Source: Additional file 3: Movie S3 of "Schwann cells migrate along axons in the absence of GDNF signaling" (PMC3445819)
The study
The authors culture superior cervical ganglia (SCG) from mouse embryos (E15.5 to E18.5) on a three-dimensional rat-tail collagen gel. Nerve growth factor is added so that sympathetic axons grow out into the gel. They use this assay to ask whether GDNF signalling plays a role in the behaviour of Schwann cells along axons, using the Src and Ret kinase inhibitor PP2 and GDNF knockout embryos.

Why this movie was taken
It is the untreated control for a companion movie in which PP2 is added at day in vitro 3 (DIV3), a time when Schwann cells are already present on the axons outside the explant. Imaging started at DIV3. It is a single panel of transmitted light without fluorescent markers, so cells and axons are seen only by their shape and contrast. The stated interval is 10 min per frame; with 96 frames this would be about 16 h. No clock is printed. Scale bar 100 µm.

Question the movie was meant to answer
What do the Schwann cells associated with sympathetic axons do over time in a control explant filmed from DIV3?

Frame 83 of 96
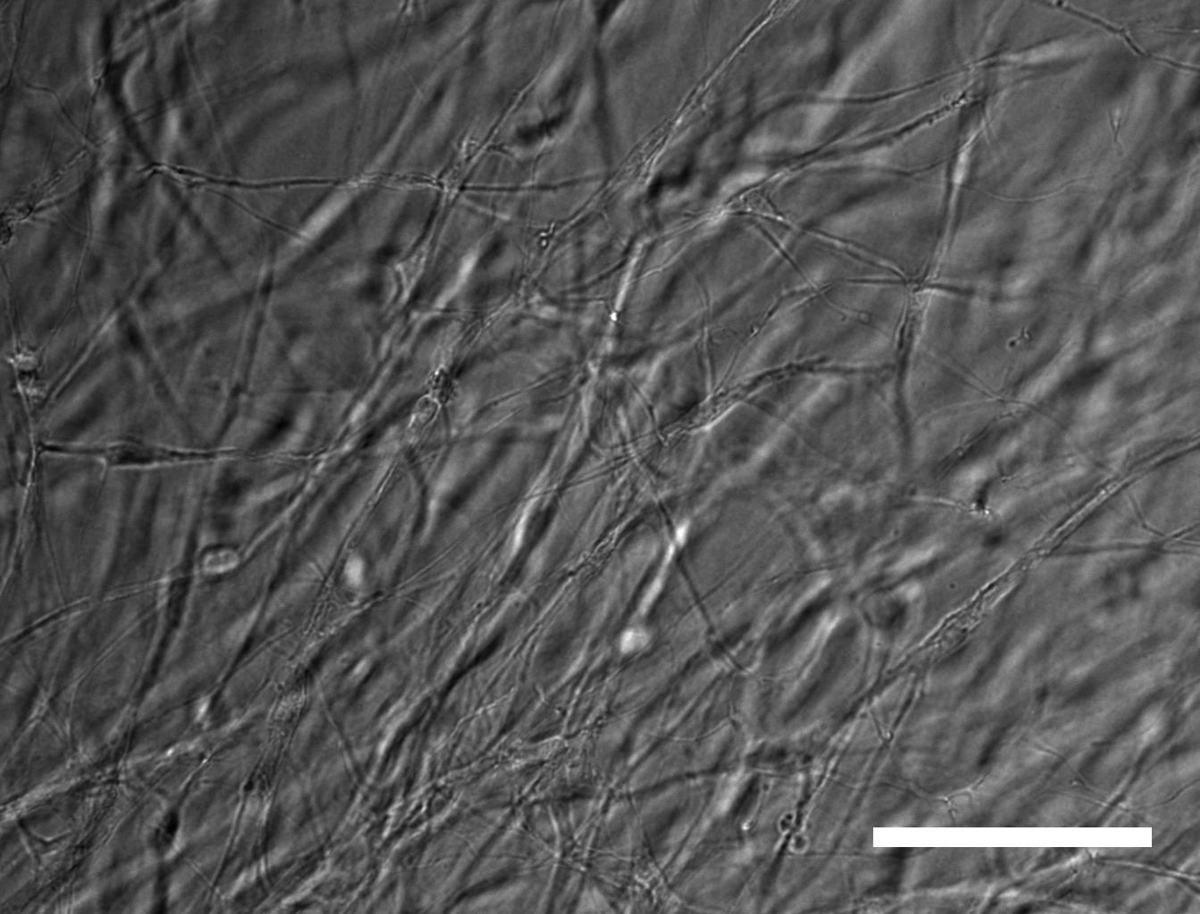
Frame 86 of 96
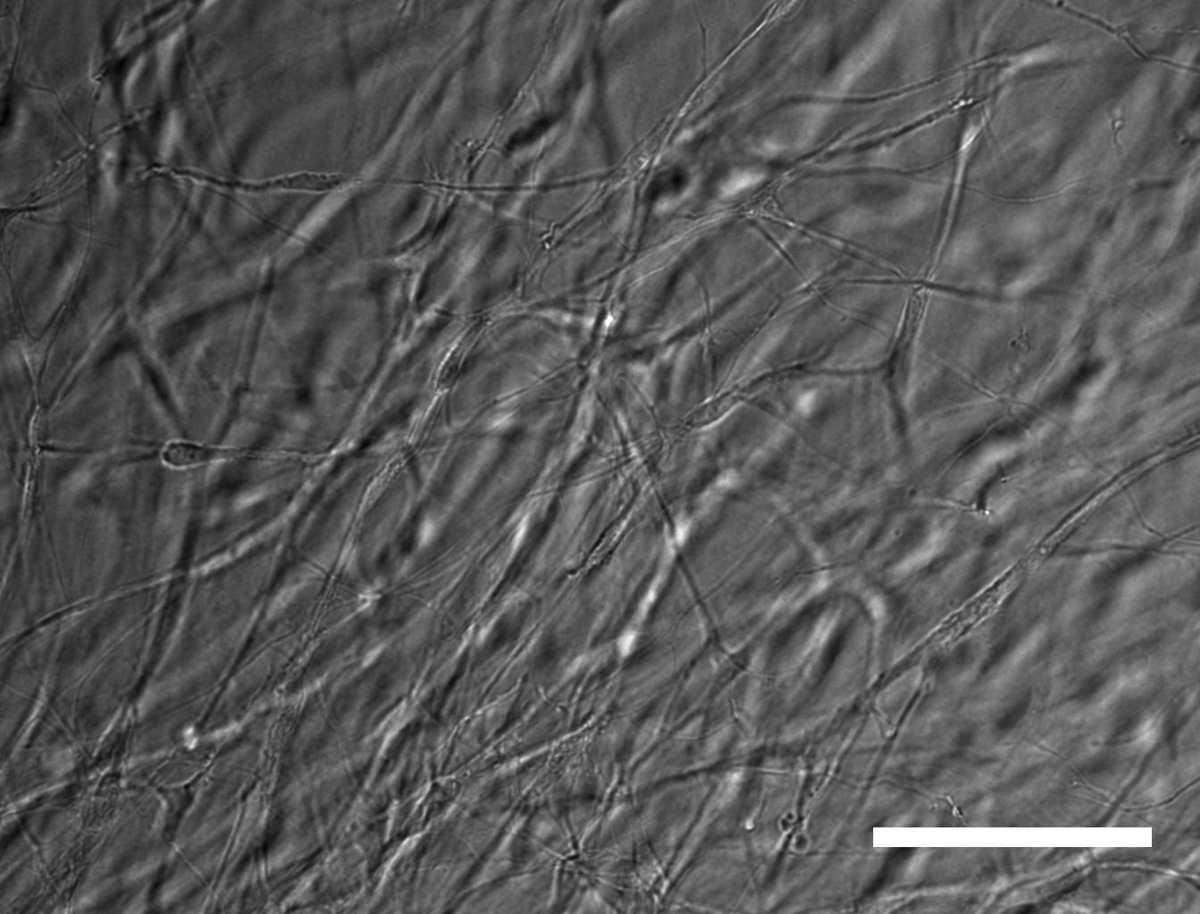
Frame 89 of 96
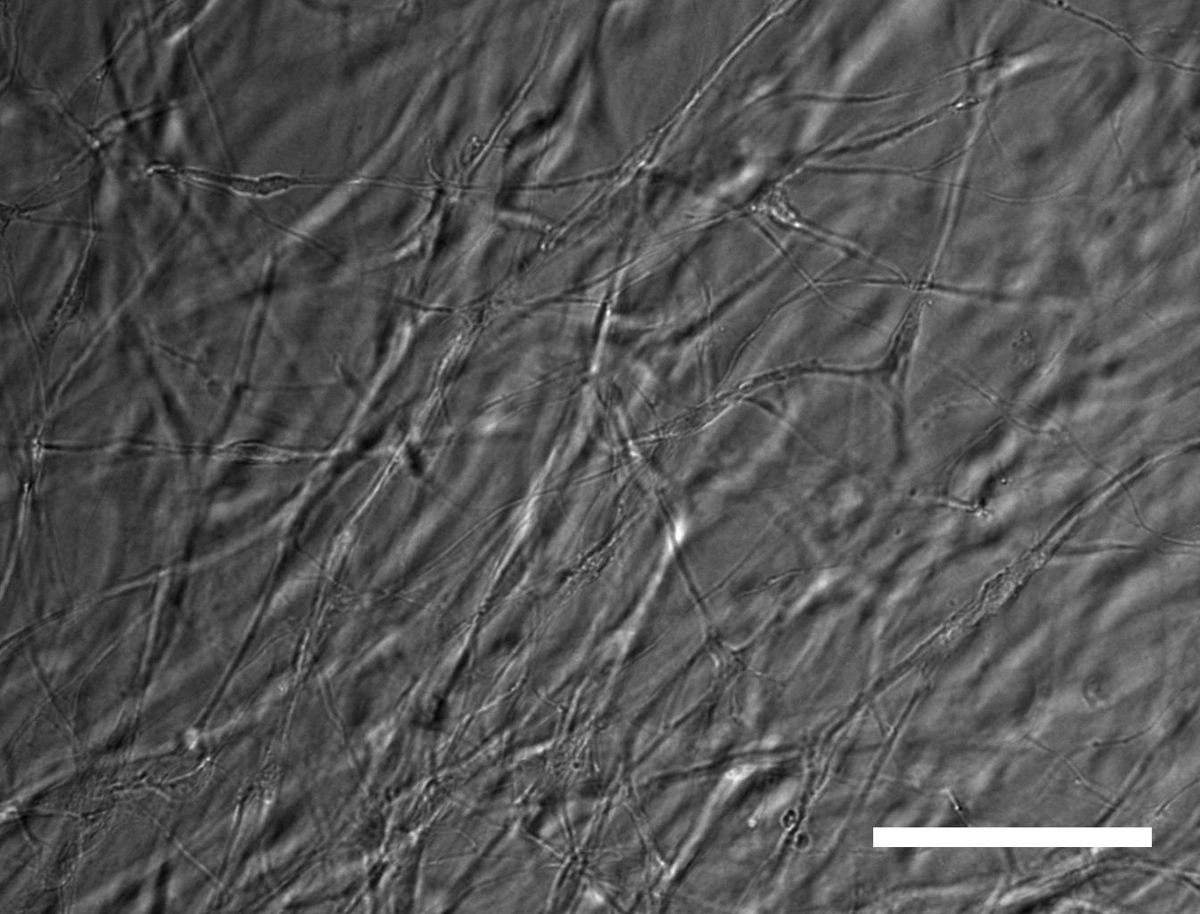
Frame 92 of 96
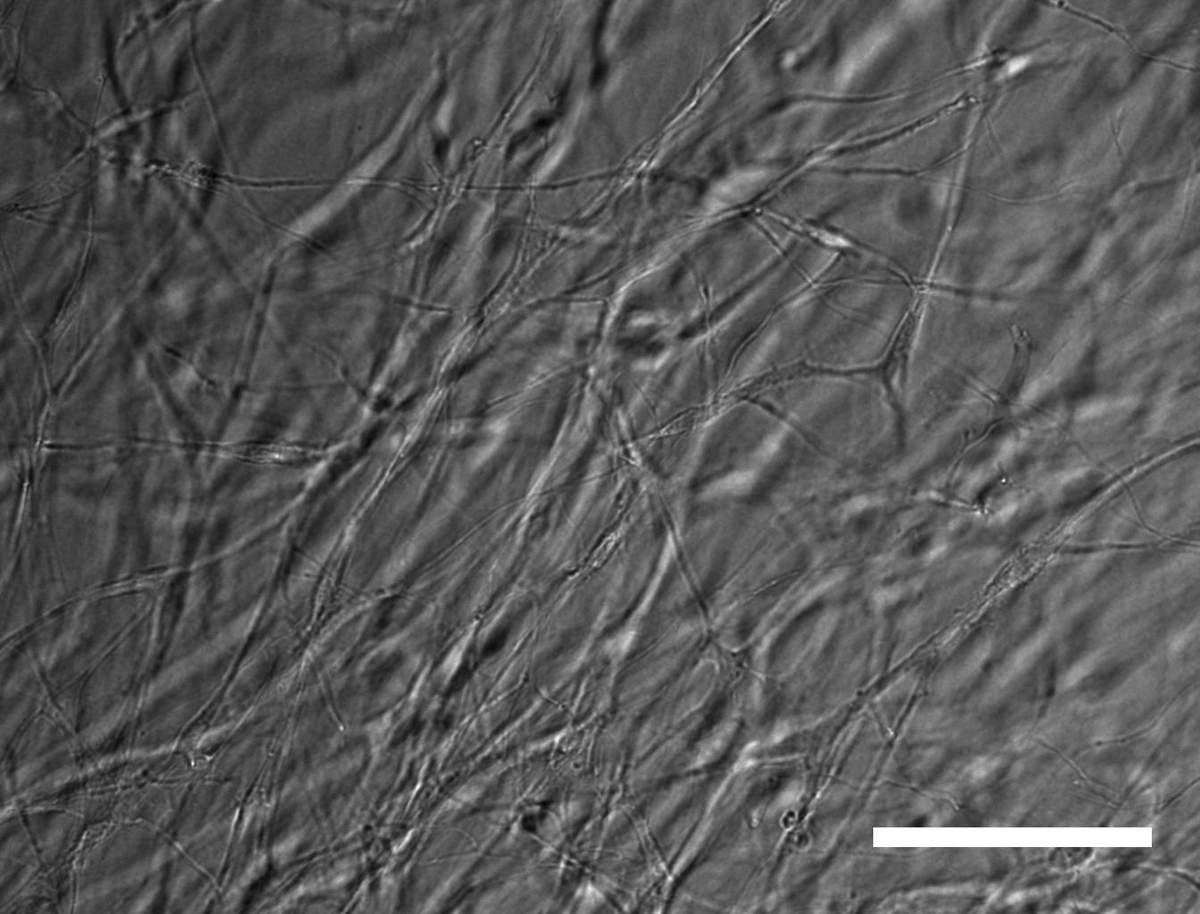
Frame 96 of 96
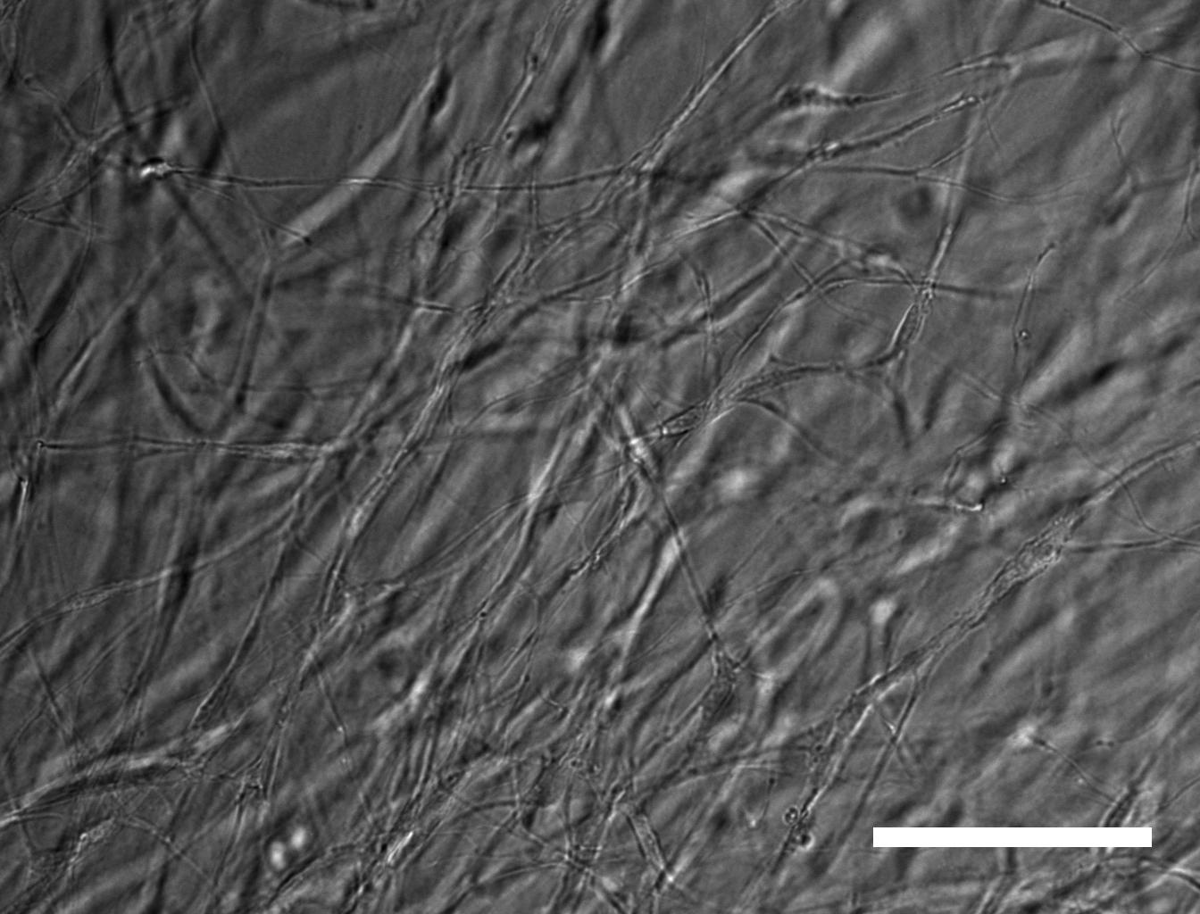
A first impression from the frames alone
A probable daughter makes a fast, sustained run sideways and back toward the proximal side. Seen: a cell at the upper fork divides. A spindle then appears on the horizontal fibre and ends near the left crossing about 100 µm away, some 140 min later. That averages about 40 µm/h, compared with about 15–40 µm/h in the shorter outward bursts. Inference: the longest run in the film is not outward, so outward spread may come from the layout of the tracks and from population pressure more than from a fixed directional cue in each cell. Recent division may also reset polarity. Identity between frames is probable but not certain, and the ganglion position is assumed.

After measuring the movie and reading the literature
Newborn Schwann-like cell runs sideways after its mother divides
In a living nerve culture, a glia-like cell that had sat still at an axon crossing divided, and one daughter at once travelled about 95 µm sideways and somewhat inward along a crosswise fibre; another newborn cell in the same film made an equally long run outward, so the direction is not special.

Untested first: I did not compare newborn with non-dividing cells systematically, and no other movie could be used, so whether division drives the run is open.

The run itself is real. A cell at an axon fork rounds in frame 81 and is two cells in frame 82. The left daughter flattens onto the crosswise fibre within one frame and slides along it as one spindle. It covers 94-100 µm in 140 min, about 40 µm/h, and about 50 µm/h in the fast phase before it slows at the left crossing after frame 93. Frame jitter is at most about 2 px and the fibre stays still. No handover is seen.

The mother had climbed the oblique fibre, reached the fork near frame 62 and stayed about three hours, with a process already on the left fibre. The sister is seen only near the fork afterwards. The daughter went where the mother's process lay: one case, an association only.

The wider claim is weaker. The run is more sideways (about 80 µm) than inward (about 55 µm), given the 52 degree fibre angle and a ganglion assumed at lower left. It is not the longest run: a daughter born at frames 31-32 went about 97 µm outward in 160 min. A neighbour born at frame 82 ran proximally about 57 µm in an hour. In all, 3 of 6 followed daughters ran 50 µm or more and 3 did not. A cell with no visible division ran about 56 µm in 90 min on a parallel fibre, the opposite way. These comparisons are by eye, on cells chosen because they were visible. Crowding is not tested; the fibre ahead looked empty.

The source paper measures the leading cell's distance and the mitotic index (Fig. 3) and says only that cells in S3 and S4 migrate. The earlier paper with this assay found that migration continues when division is blocked. Skin mesenchyme shows the same sequence in large numbers: separation, then about 180 min of fast persistent migration. Enteric neural crest cells often move against the main direction in normal gut. What is left as new is the cell type and the axon substrate.

Best reading (about 60%): sibling separation and a fibre-guided run, perhaps with a post-division boost. Main rival (about 30%): ordinary intermittent migration coinciding with division. Nuclear-labelled tracking of newborn and non-dividing cells on radial and crosswise axons would decide.

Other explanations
(1) Normal intermittent migration that merely coincides with division. For: a spindle on the parallel lower crosswise fibre, no division seen in f81-96, ran ~56 µm the other way in f83-92, ~37 µm/h (by eye), after standing for many frames (kymograph); and 3 of 6 daughters did not run. Against: the focal mother had been parked ~3 h and movement began at cytokinesis. ~30%. (2) Two cells handing over along the fibre: frame-by-frame views show one continuous body; 10 min gaps leave a small doubt. ~2%. (3) Drift, focus or spliced frames: jitter at most ~2 px, steady frame correlation, fixed fibre and crossings. <1%. (4) Fibre tension pulling the cell: the fibre and its side branches stay put while the body passes. ~2%. (5) Repulsion from the sister or crowding: the daughter moves away from its sister, but the fibre ahead looks empty, so crowding is not shown; sibling repulsion is not excluded. ~4%. (6) The first reader's inference that cells lack a fixed directional cue is compatible with the mixed directions (1 outward, 1 proximal, 1 sideways of 3) but three runs cannot test it.

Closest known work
Nearest: PMC10553821 (opened): in embryonic mouse skin, newly divided mesenchymal cells separate at cytokinesis and then migrate fast and persistently for ~180 min before slowing; same sequence and timing, different cell type and substrate, with large samples. What is left as new here is only the cell type and substrate (Schwann-like cells on sympathetic axons), in 3 of 6 daughters. PMC4101823 (opened): enteric neural crest cells in control gut often move against the main direction and reverse suddenly; same disorder of direction, different lineage. PMC3241675 (opened): same SCG assay and group; Schwann cells migrate when division is blocked with aphidicolin, distance modestly reduced; 'backward' movement is discussed only for ErbB signalling loss. Division is thus not needed for migration; post-mitotic runs are not described in the passages read. PMC3522601 (opened): cultured Schwann cells change direction spontaneously. PMC7619237 (opened): pre-mitotic shape instructs division and daughter state in endothelial and neural crest cells; here the mother rounds, so only an analogy.

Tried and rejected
Handover between two cells: rejected by the frame-by-frame view. Drift: rejected. 'Longest run is not outward': rejected by an outward daughter run of equal length. Division as a requirement for a run: rejected by the lower-fibre cell and the aphidicolin data in PMC3241675. Running as a rule for daughters: 3 of 6 did not. The kymograph shows the parked mother and the run but is noisy where blur crosses. Daughters of the f48-49 and f61-62 divisions, and the lower f31-32 daughter, were not followed far enough to count. S4 at 6-frame spacing in one region: mostly stable crosswise fibres, no run seen; too coarse to count as a negative.

